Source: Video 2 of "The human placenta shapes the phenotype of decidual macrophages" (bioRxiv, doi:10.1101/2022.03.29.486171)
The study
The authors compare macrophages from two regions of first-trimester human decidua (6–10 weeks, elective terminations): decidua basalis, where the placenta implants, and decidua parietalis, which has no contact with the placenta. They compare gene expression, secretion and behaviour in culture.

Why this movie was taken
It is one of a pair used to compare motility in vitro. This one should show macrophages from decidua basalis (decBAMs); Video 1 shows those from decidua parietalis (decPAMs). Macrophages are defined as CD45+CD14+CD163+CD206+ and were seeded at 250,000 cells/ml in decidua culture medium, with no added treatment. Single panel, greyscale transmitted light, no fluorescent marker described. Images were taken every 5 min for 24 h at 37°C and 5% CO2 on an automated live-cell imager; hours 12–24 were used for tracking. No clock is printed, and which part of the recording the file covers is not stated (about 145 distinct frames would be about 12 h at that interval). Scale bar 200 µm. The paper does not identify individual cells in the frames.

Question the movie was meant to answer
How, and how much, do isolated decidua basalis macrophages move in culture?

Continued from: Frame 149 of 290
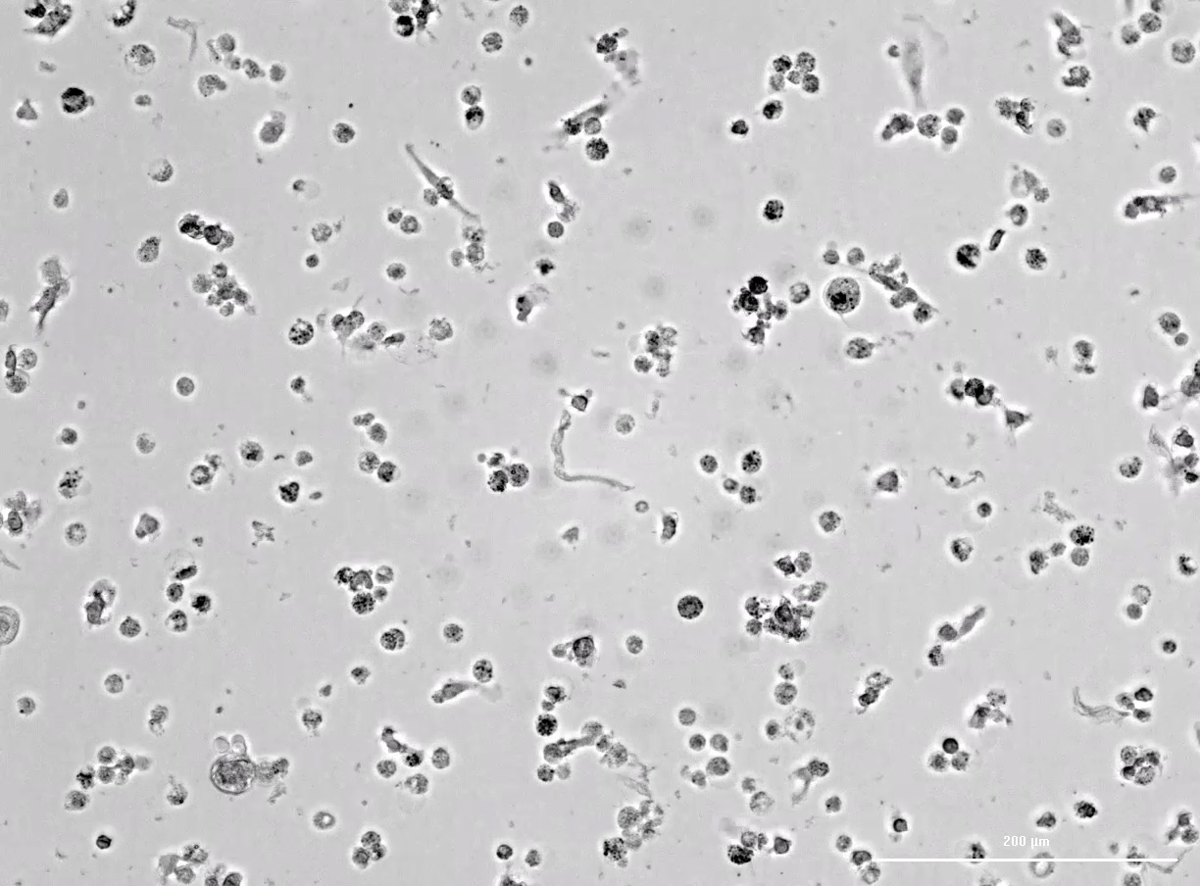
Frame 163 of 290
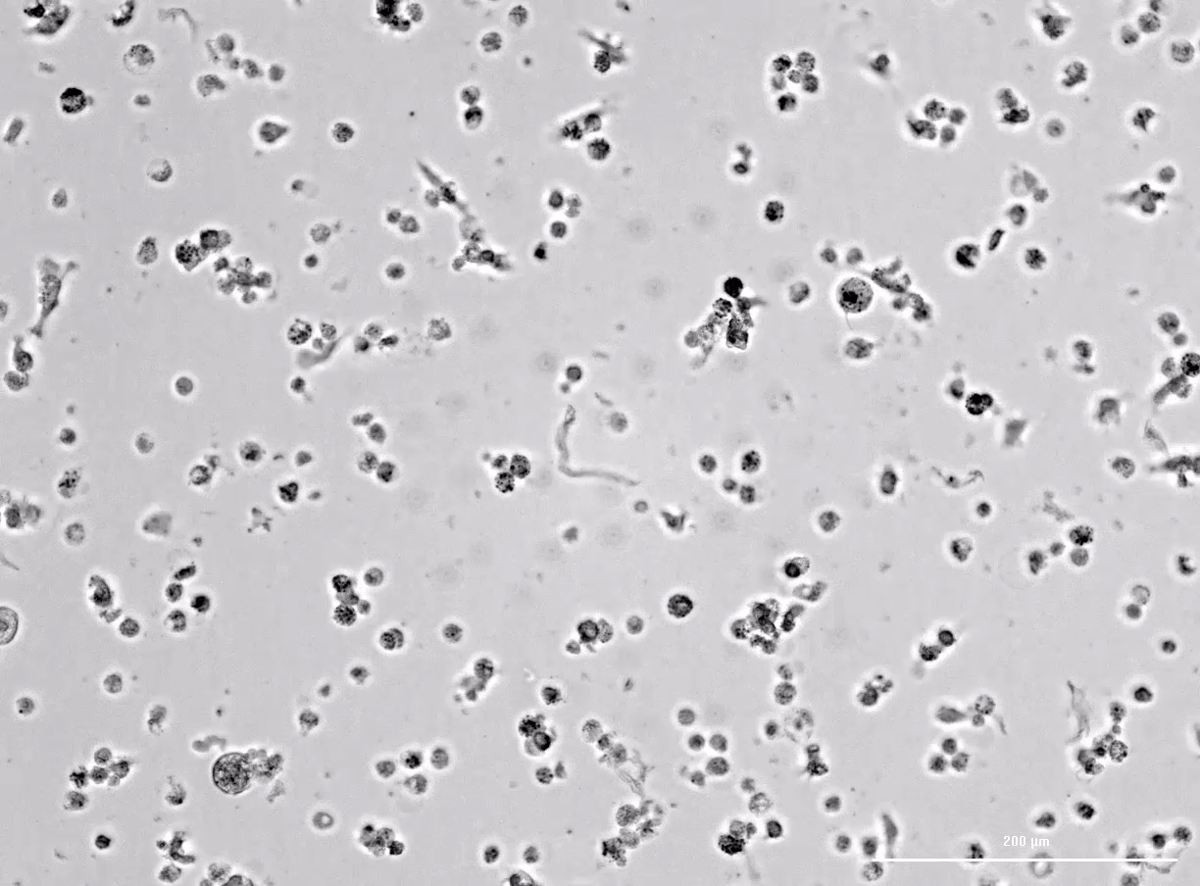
The active minority keeps contracting and re-spreading over about 35 min (at the assumed interval), and two groups now meet. The smaller clump beside the dark cluster stays compact at first, then strings out toward it and joins within about 10–15 min, leaving pale tails behind. Hidden adherent cells probably pull the clump across; attraction, chance contact and pulling from the dark cluster all remain possible.

The fan-shaped cell near the top releases its rear from the chain within about 10–15 min and contracts around a small dark cell that had lain at its edge, ending some 40 µm clear of the round cells. It therefore completes its exit instead of rejoining them, and the dark cell is probably riding on it or being handled by it; uptake is not shown. A stretched cell in the lower half likewise rounds up into a pair, while a new pale process spreads left of centre.

The small cell separates from the bent strand, which keeps its shape. The largest cell alternates between pale and swirled and dark and granular, and the smooth bodies at its rim string out into a short chain beside it, so they are probably small cells, possibly erythrocytes, or vesicles.

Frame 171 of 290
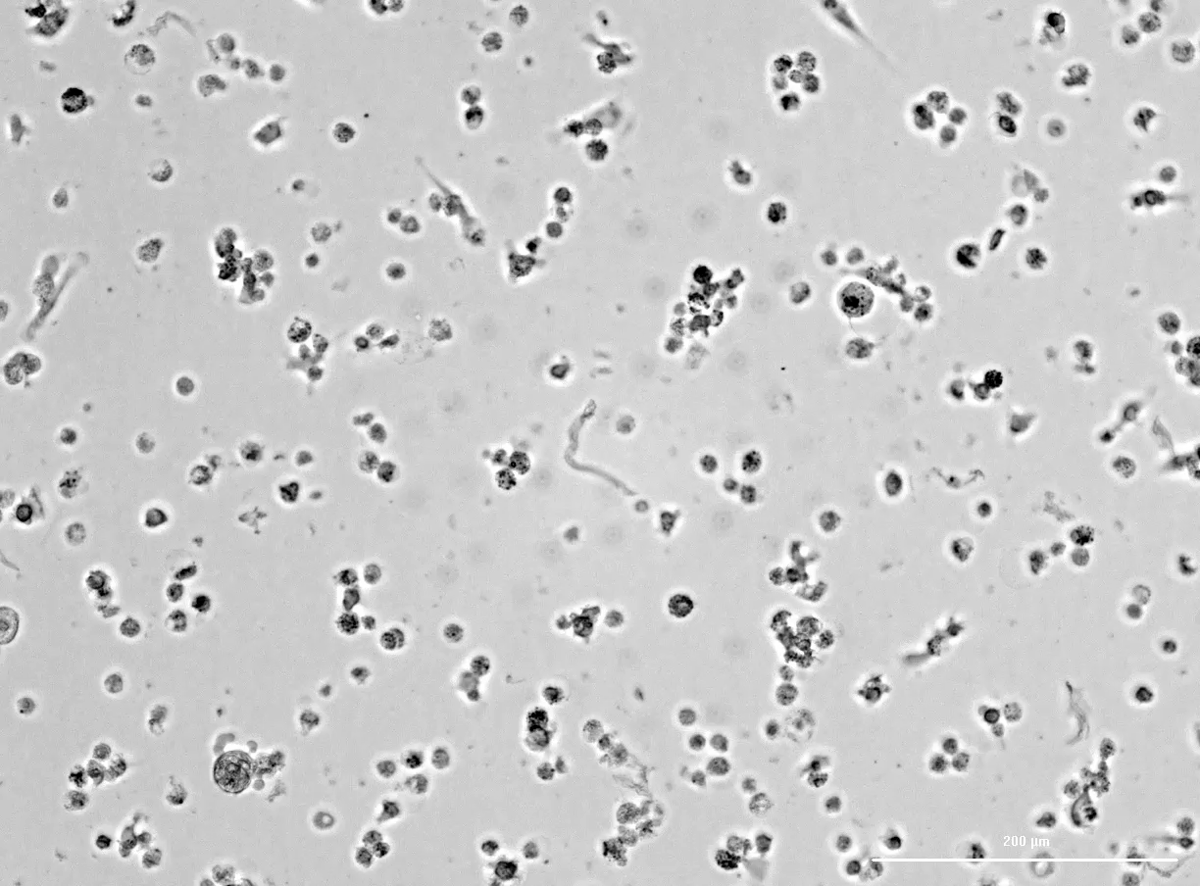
The active minority joins and parts from other groups over about 20 min (at the assumed interval), while most isolated round cells hold still. In the lower half, a compact clump stretches into a chain that touches the small group above it, then breaks again within 10–15 min, leaving two tight groups. Traction from spread cells probably stretches the clump until its weakest contacts give way. Two groups at upper left also meet early, but stay joined.

Near the top, the cell that left the chain of round cells polarises again and crawls farther off toward the edge of the field, drawing out a long, thin tail, one of the clearer solo journeys so far.

The dark cluster's darkest cell swings slightly toward the large granular cell, then about 30 µm away as a process on that side extends and withdraws. This repeated reversal gives little support to sustained attraction.

Near the bent strand's lower tip, one cell changes from star-shaped to elongated, spreads a small sheet, then compacts, almost without travelling. Its actin protrusions probably fail to establish a stable front. The largest cell remains intact and stationary, with smooth bodies still shifting around its rim.

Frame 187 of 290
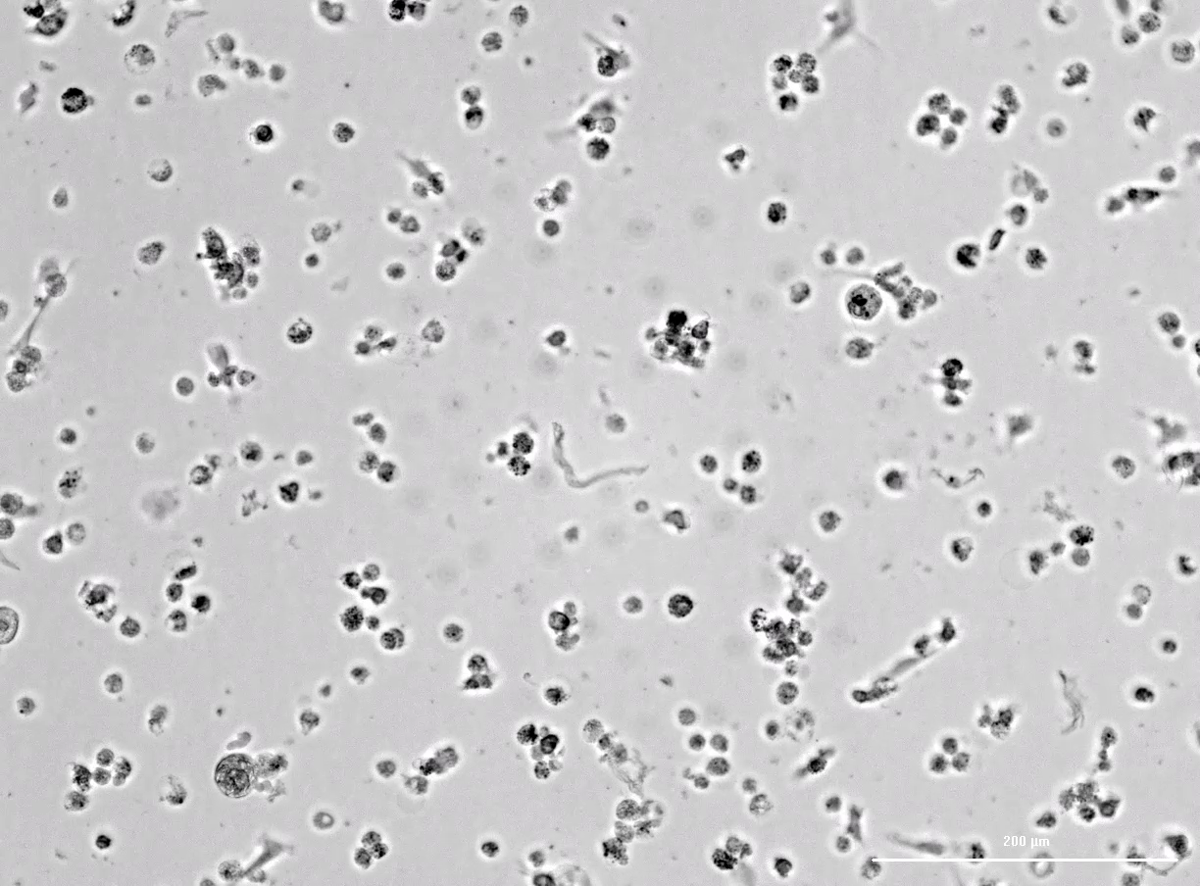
The active minority is pulling on its surroundings as well as crawling over about 40 min (at the assumed interval). A cell in the small group left of the bent strand extends a pale sheet toward the strand's upper end, then withdraws it within some 15 min; the strand's upper end moves about 25 µm toward the group while its free lower end swings up. Integrin grip followed by actin-myosin retraction would explain this, the most direct sign so far of a cell pulling on the strand. The group later separates slightly, with no engulfment.

Left of centre, a pale cell group leaves a round granular companion in place, stretches out, then shortens as it travels roughly 50 µm, one of the clearer net displacements so far. The dark cluster draws in its trailing cells and compacts, its darkest cell shifting about 35 µm and ending about 20 µm farther from the large granular cell.

In the lower half, the two separated groups rejoin, so their break was temporary. To their right, an elongated group reaches the cell below it and stretches to 80 µm, probably under traction at opposing ends.

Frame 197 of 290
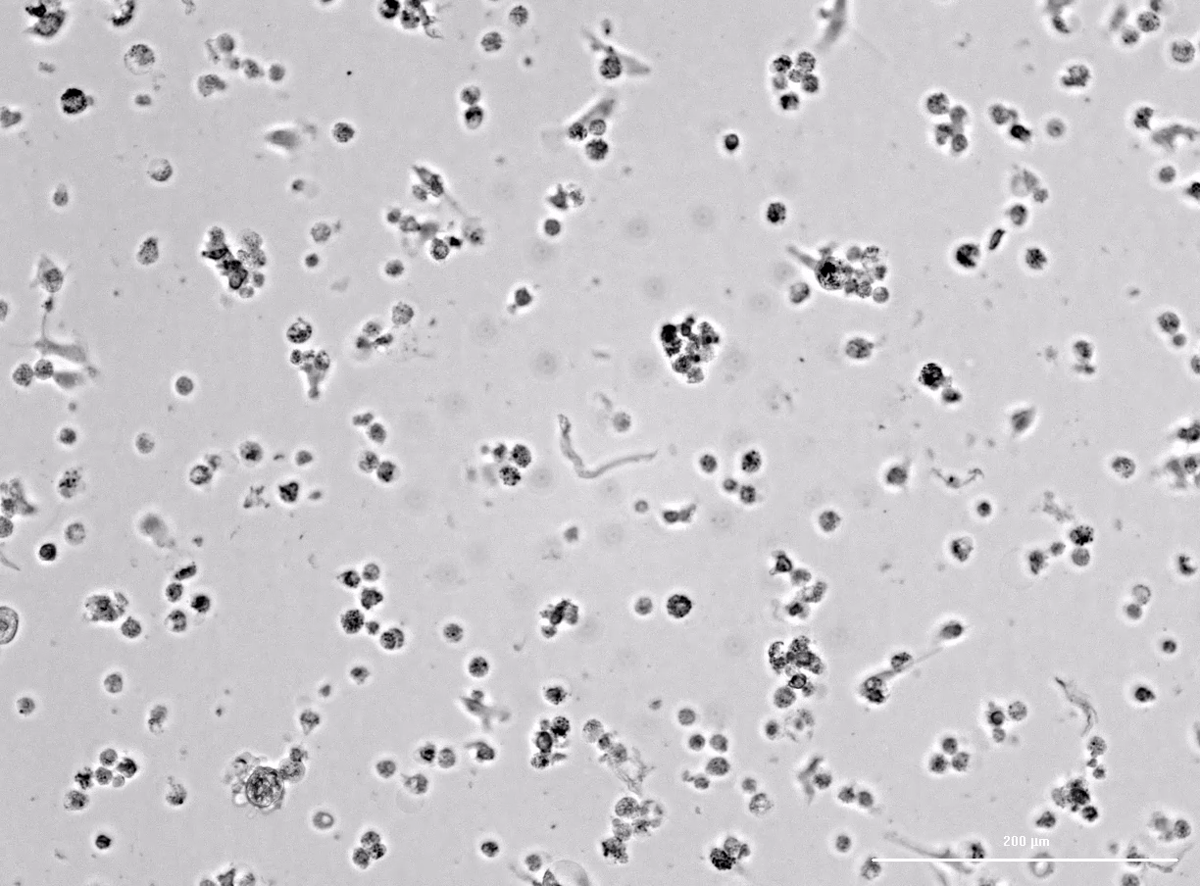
The active minority is moving cells that had seemed fixed, over about 25 min (at the assumed interval). The large granular cell, which has barely travelled so far, is drawn into the chain of cells beside it: within some 10 min it deforms, shifts about 30 µm and ends overlapped with its neighbours, a pale, tapered process projecting from its far side. That process belongs to a thin, spread cell already visible along the chain, so a hidden carrier is probably pulling or climbing over it; engulfment is not shown.

A small cell left of the dark cluster crawls alone along a bent path, about 35 µm net, so movement does not depend on attached companions. At far left, beside three rounded cells, two pale, flattened sheets spread out within 10–15 min, probably from a cell among them, so rounded groups again contain adherent cells.

The two lower groups part again, while the elongated group to their right thins to a tether. The largest cell shifts about 20 µm onto a pale fragment fixed to the surface beside it and regains a ragged rim, which is therefore largely the fragment and the small bodies around it.

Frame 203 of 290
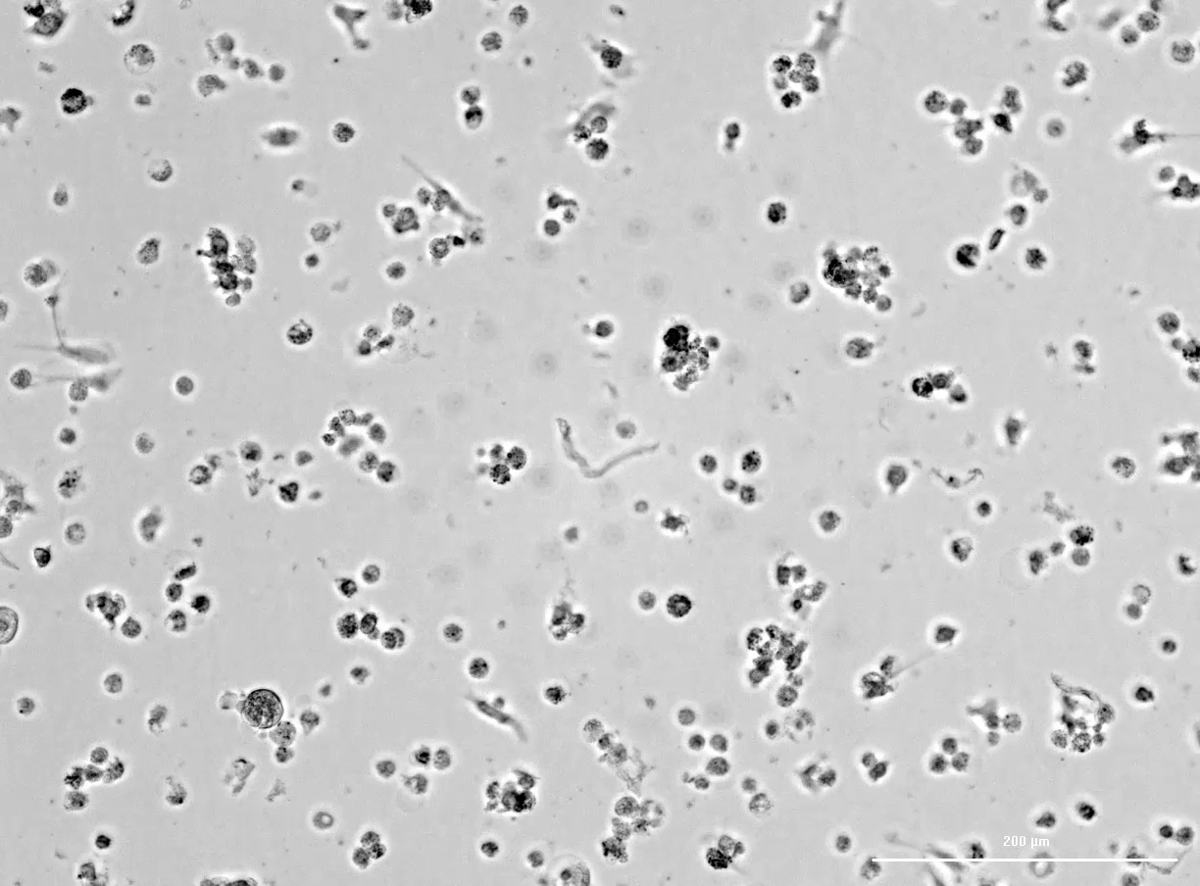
The crawling minority makes some of its clearest net journeys so far, over about 15 min (at the assumed interval). The small cell left of the dark cluster travels steadily about 55 µm toward it, a solo pace near 4 µm/min, though one path cannot show attraction. Left of centre, the pale group again leaves its round granular companion, stretches, then contracts and joins a neighbouring chain, having moved about 45 µm, so its traction redistributes attached cells.

The largest cell shifts about 50 µm, mostly early, and takes its attached pair along while the pale fragment it had overlapped stays behind, so it comes out round and smooth-edged. Its frayed rim was therefore borrowed from its surroundings, and the move is probably traction by its attached neighbours.

To the right, the tether comes away from its upper cell and stays with the lower group, as adhesion failure under tension would produce. Near it, a cluster climbs about 35 µm onto a pale strand, probably using it as a foothold. The two lower groups rejoin, then part again.

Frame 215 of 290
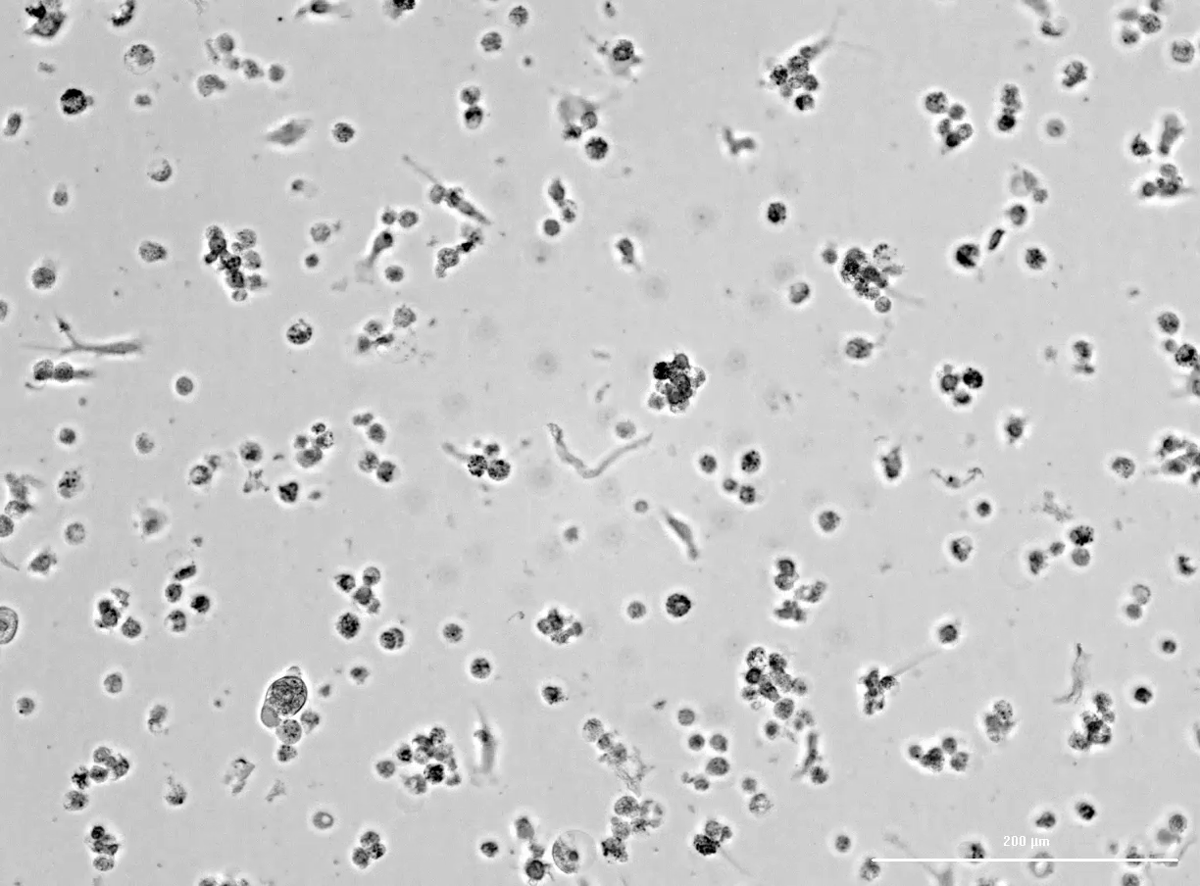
The crawling minority keeps changing direction and regrouping over about 30 min (at the assumed interval). The small cell that had been heading for the dark cluster turns and passes it, travelling about 55 µm toward the upper edge and ending elongated. That argues against sustained attraction to the cluster.

In the lower half, a tight clump shifts about 55 µm sideways, mostly within 10 min, and merges with a neighbouring group. Hidden adherent cells probably haul it, since aggregation here repeatedly coincides with movement. Left of centre, the pale chain instead divides into two groups.

On the right, the cluster comes off its pale strand, which straightens as it is released. The cells therefore probably bent a flexible strand as much as they climbed it. Below the bent central strand, the cell that had failed to hold a front alternates between compact and stretched, then extends to about 40 µm. The largest cell is briefly drawn out, then oval, while smooth grey bodies move round its rim, so it deforms as a whole under forces from what is attached to it.

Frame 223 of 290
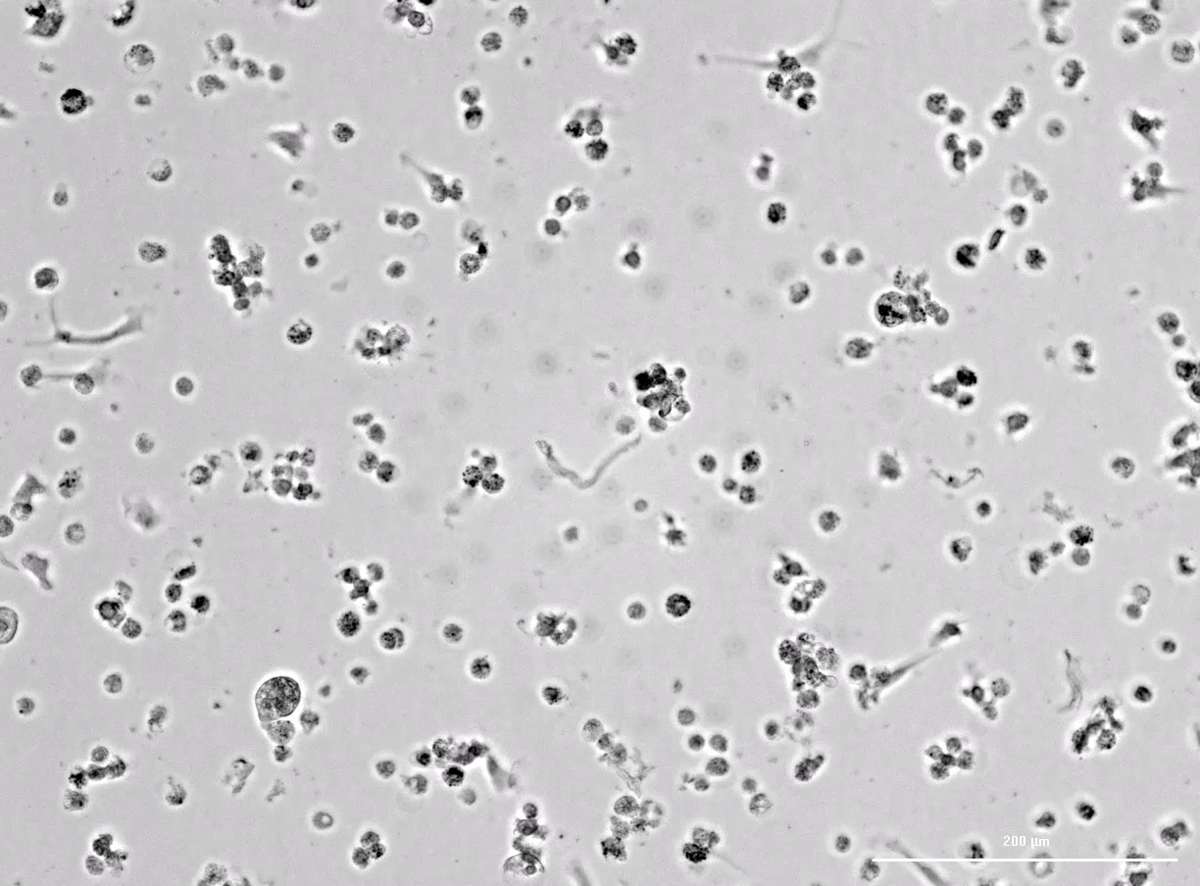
The crawling minority keeps contracting and re-extending over about 20 min (at the assumed interval), and gains little net distance. Below the bent strand, the stretched cell collapses within 5–10 min, so its elongation again failed to become sustained travel.

To the upper right of the dark cluster, a group shifts about 35 µm, leaving two cells behind, and the large granular cell with its dark patches comes out intact at its edge. It was therefore covered and carried rather than engulfed.

In the lower half, a spindle that had been lying beside the newly merged clump bends round and attaches to its edge. In the lower right, the thin tether again reaches the upper cell and thickens into a broad process, probably as a spread cell moves its body along it. Near the top, a cluster builds a second process opposite an existing one: a faint sheet comes first, then it lengthens from about 30 to over 50 µm in the final 5 min, so rapid extension followed an exploratory phase.

The largest cell fills out again and its bulges shrink, leaving one small smooth body at its lower edge.

